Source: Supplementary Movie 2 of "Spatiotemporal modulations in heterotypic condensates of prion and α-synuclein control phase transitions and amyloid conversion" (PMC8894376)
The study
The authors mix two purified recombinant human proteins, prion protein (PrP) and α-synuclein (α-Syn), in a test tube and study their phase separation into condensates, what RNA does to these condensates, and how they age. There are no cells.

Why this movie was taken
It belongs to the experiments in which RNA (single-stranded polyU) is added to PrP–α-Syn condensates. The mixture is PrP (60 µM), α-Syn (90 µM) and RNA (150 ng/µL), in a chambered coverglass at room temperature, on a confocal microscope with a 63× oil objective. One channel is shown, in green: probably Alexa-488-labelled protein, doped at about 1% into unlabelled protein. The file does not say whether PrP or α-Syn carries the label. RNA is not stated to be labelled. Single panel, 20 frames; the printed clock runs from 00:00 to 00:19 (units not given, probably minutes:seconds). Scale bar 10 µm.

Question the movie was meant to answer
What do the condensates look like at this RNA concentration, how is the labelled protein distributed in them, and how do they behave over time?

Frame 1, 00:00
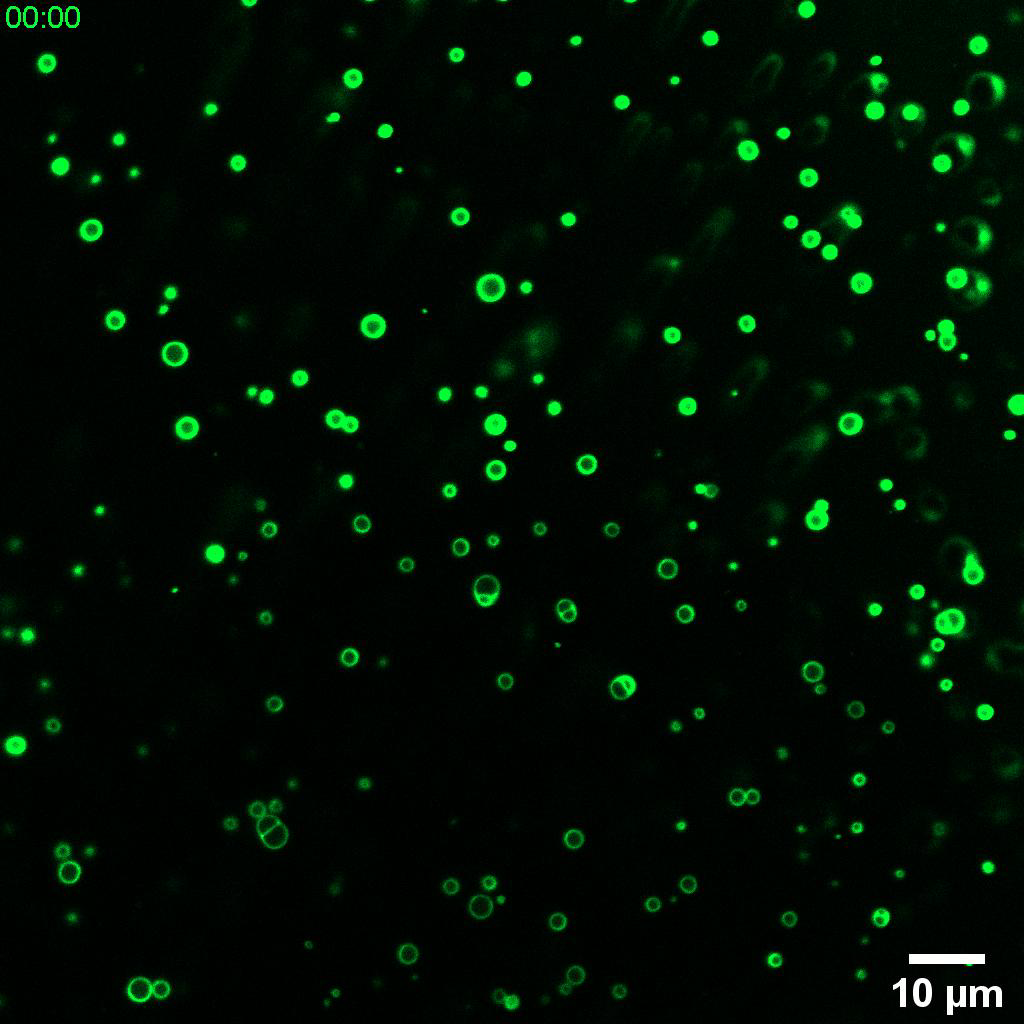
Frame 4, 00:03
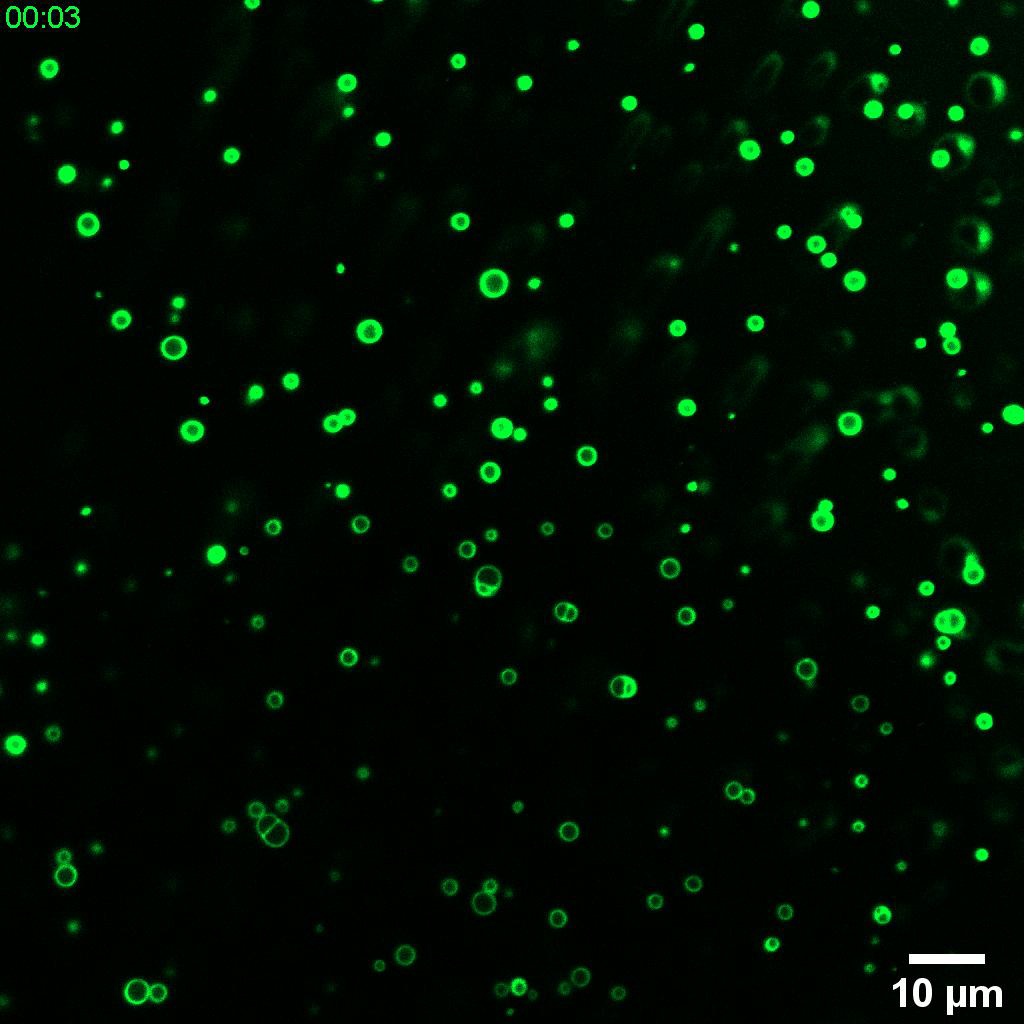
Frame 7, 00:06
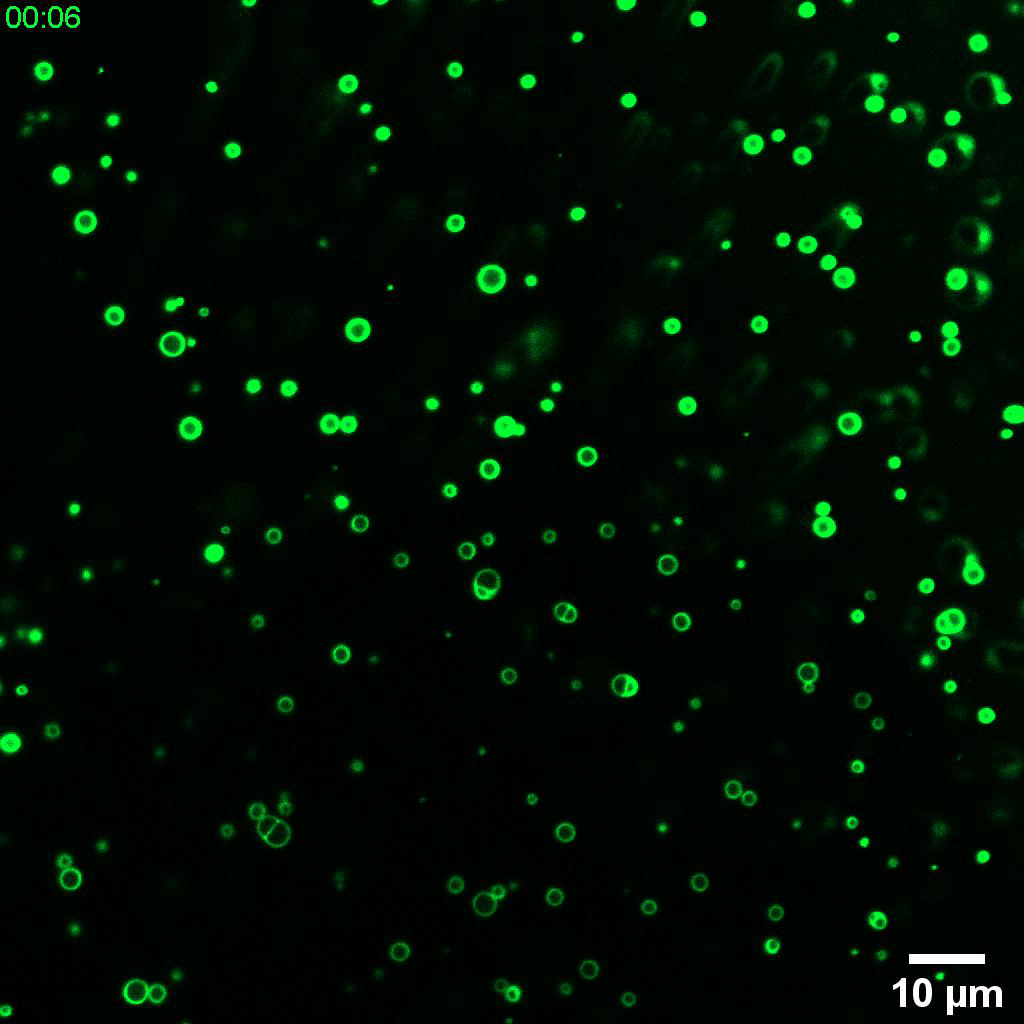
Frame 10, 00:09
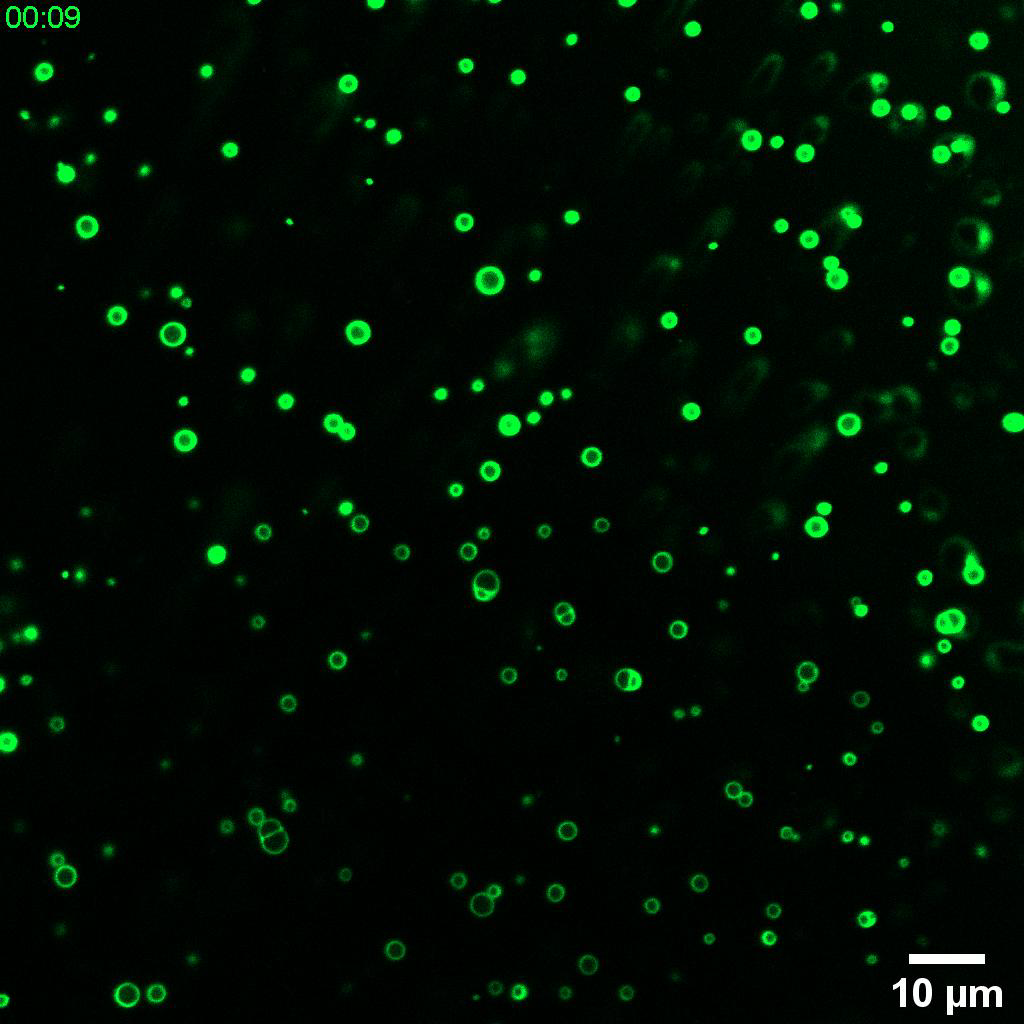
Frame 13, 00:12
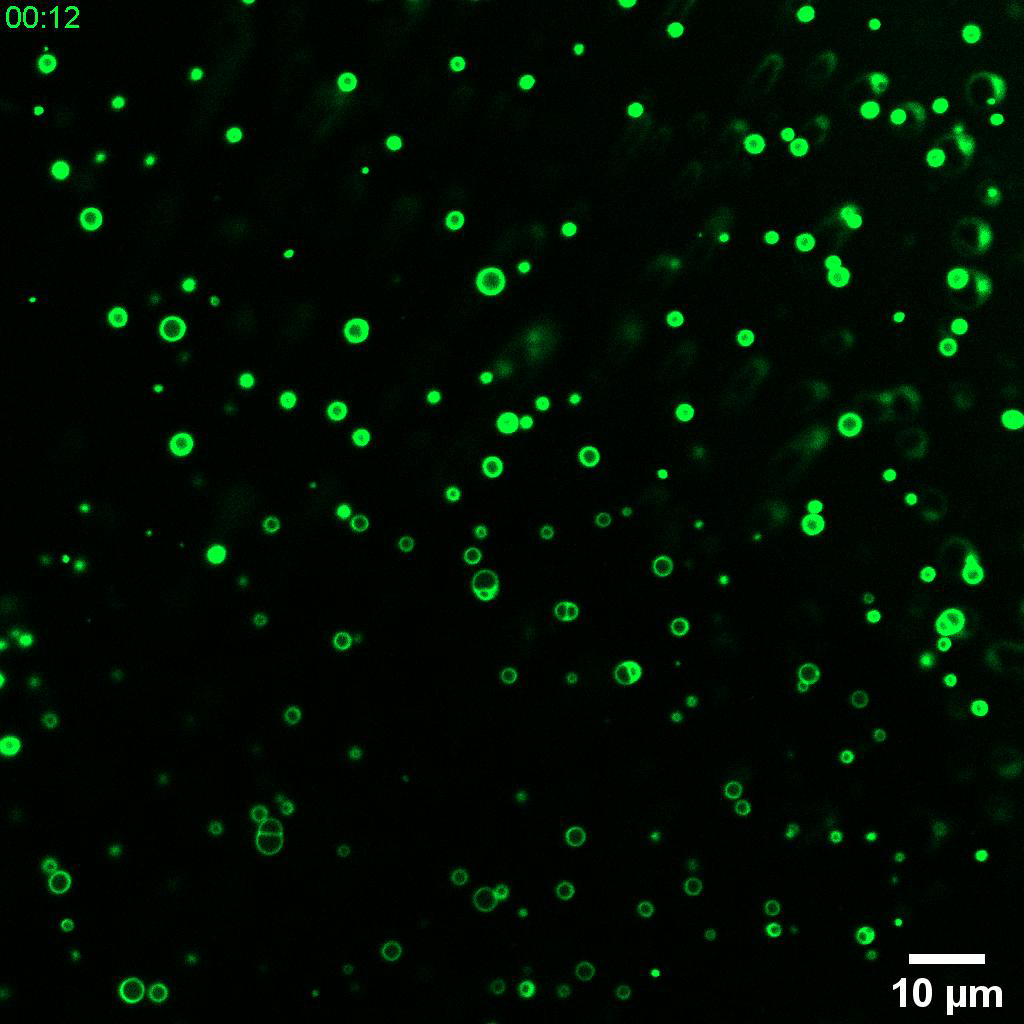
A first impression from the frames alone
Janus-like condensate: one part hollow, the other protein-dense. Seen: one body keeps a dark, thin-rimmed compartment beside a much brighter, apparently filled part, and turns as a unit through all 20 frames. Nearby shells are thin and dim all round. The notes call its compartments unequal but do not treat the unequal protein density as a finding. Inference: dense material and a hollow shell can share one body for 19 clock units without equalising. It could be an arrested merger of a filled and a hollow body, a partly hollowed condensate, or two coexisting dense phases with different PrP:α-Syn:RNA ratios. Because it sits among thin shells, purely regional causes (tilted plane, uneven mixing) do not easily explain the bright part. Clipping and overlap in depth are caveats, though turning together argues against chance overlap.

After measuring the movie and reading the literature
Joined hollow droplets with unequal walls
In a test-tube mix of prion protein, α-synuclein and RNA, 2 of 5 bodies found with a wall dividing two cavities have one thin dim side and one thick bright side with smaller cavities, and both keep this difference for the 20 frames filmed (probably about 20 seconds).

With enough RNA, droplets of prion protein and α-synuclein become hollow, as the source paper reports. The first reader picked out one body that looked half hollow and half filled.

What could not be tested comes first. There is one colour, one focal plane, no photobleaching and no body seen forming, so composition and origin remain inference.

The body is real: about 3.8 by 3.2 µm, present in 20 of 20 frames, turning as a unit. One side has a dim rim around a dark cavity; the other reaches display saturation. The two halves do not converge. But the bright half is not filled: all 20 frames show a smaller cavity inside it. The correct description is two hollow compartments sharing a wall, one side thin and dim, the other thick and bright.

An automated search gave 13 candidates with two or more cavities; five have a shared dividing wall in all frames. Two of the five are unequal and three about equal. A sixth, smaller body is ambiguous.

Must the bright side contain denser protein? No. In a blur model, a wall three to four times thicker at the same density roughly gives the measured wall ratios, though the model's large cavity is too dark. Could it be a tilted view of two equal shells? Equal shells can mimic single ratios, up to 2.33 for the far wall, but none of 1,301 models with a dark large cavity matched all measurements together. Axial blur was assumed.

For origin, incomplete merger of a thick-walled and a thin-walled condensate is slightly favoured, because single bodies of both kinds share the field. Against it, no merger was seen, and three touching pairs drifted apart. Uneven hollowing of one condensate is nearly as likely: the bright lobe of the second unequal body shows another small cavity late in the movie, and the ambiguous body holds several.

Persistence is unremarkable. Thermal rotation and translation imply about 0.3-1.2 s per frame, so the clock shows seconds, and the paper's photobleaching reaches only about 30% recovery by 100 s at this RNA dose.

The RNA-free movie has only filled, fusing droplets. Figs. 4, 6 and S6 show coexisting hollow, thick-ringed and filled bodies but no unequal joined pair. Janus-like two-lobed condensates and arrested hollowing are published; the likely nearest earlier paper could not be opened. This is a modest variant of known behaviour.

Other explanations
1. Uneven hollowing of one condensate (several cavities, one enlarges): about 35%, raised after re-checking. For: the bright lobe at (485,590) shows a second small cavity late; the body at (880,917) is round with one main and one or two smaller cavities; arrested phase separation producing several cavities is published (PMC9908939). Against: the dim side's wall is uniformly thin; cavity enlargement was not seen.
2. True Janus body, two dense phases of different PrP:α-Syn:RNA ratio: about 12%. For: Fig. S6d shows α-Syn very unequal among PrP-positive droplets. Against: single channel of unstated label; both sides are hollow; thickness alone reproduces the main wall ratios.
3. Optical effect of tilt, focus or overlap: about 8%. Evidence for it: single measurements can be mimicked by equal-wall shells. Unconstrained far-wall ratio reached 2.8; with a dark large cavity a first model gave at most 1.53, but a wider search reached far/rim 2.33, dividing wall/rim 2.56 and half-mean ratio 2.41. Against: 0 of 1,301 equal-wall models with a dark large cavity reached the measurements jointly, at relaxed thresholds, whereas same-density thick-wall models reproduce the main wall ratios. Axial blur was assumed.
4. Clipping alone: rejected for the contrast (dim half unclipped; clipping lowers the ratio), accepted for the filled look.

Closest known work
Nearest opened, for hollowing: PMC9908939 (passages read). Same: polymer-poor cavities trapped in condensates by arrested phase separation, including after adding RNA. Different: no unequal walls around two cavities in passages read.
Nearest opened, for the Janus idea: PMC7870978 (passages read). RNA competes for a shared partner, giving partly engulfed and Janus-like two-lobed condensates. Different: lobes are identified dense phases, not two hollow compartments in one label.
PMC8894376 (source, opened): same sample; hollow and filled bodies coexist; unequal joined cavities not described.
PMC10870063 (opened at passages): vesicular condensates with gel-like rims that settle without merging. Same: arrested rims. Different: no unequal joined pair found.
PMC12594852 and PMC13001306 (opened by keyword): hollow protein-DNA condensates and simulated protein-RNA vesicles; no unequal joined pair found.
PMC7354941 (ordered hollow RNA-protein condensates, likely nearest prior work): not openable, so not excluded.
Left as new: only the unequal-wall, shared-wall pair in PrP-α-Syn-RNA, in 2 bodies of one movie.

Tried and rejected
Filled bright half: rejected. Need for denser protein: not supported, same-density thicker wall suffices. Recovering clipped signal from the red and blue channels: too variable. Equalisation or bleaching over time: none. Earlier claim that equal shells reach at most 1.5-fold: withdrawn, a wider search reached 2.33 on that ratio; only the joint pattern fails. First positive control of that model returned no values; its rewritten version worked except where the thick walls closed the small cavity. Rim-asymmetry ranking: dominated by out-of-focus crescents, not used. Earlier count of 3 of 6 by eye: replaced by 2 of 5 plus one ambiguous body.

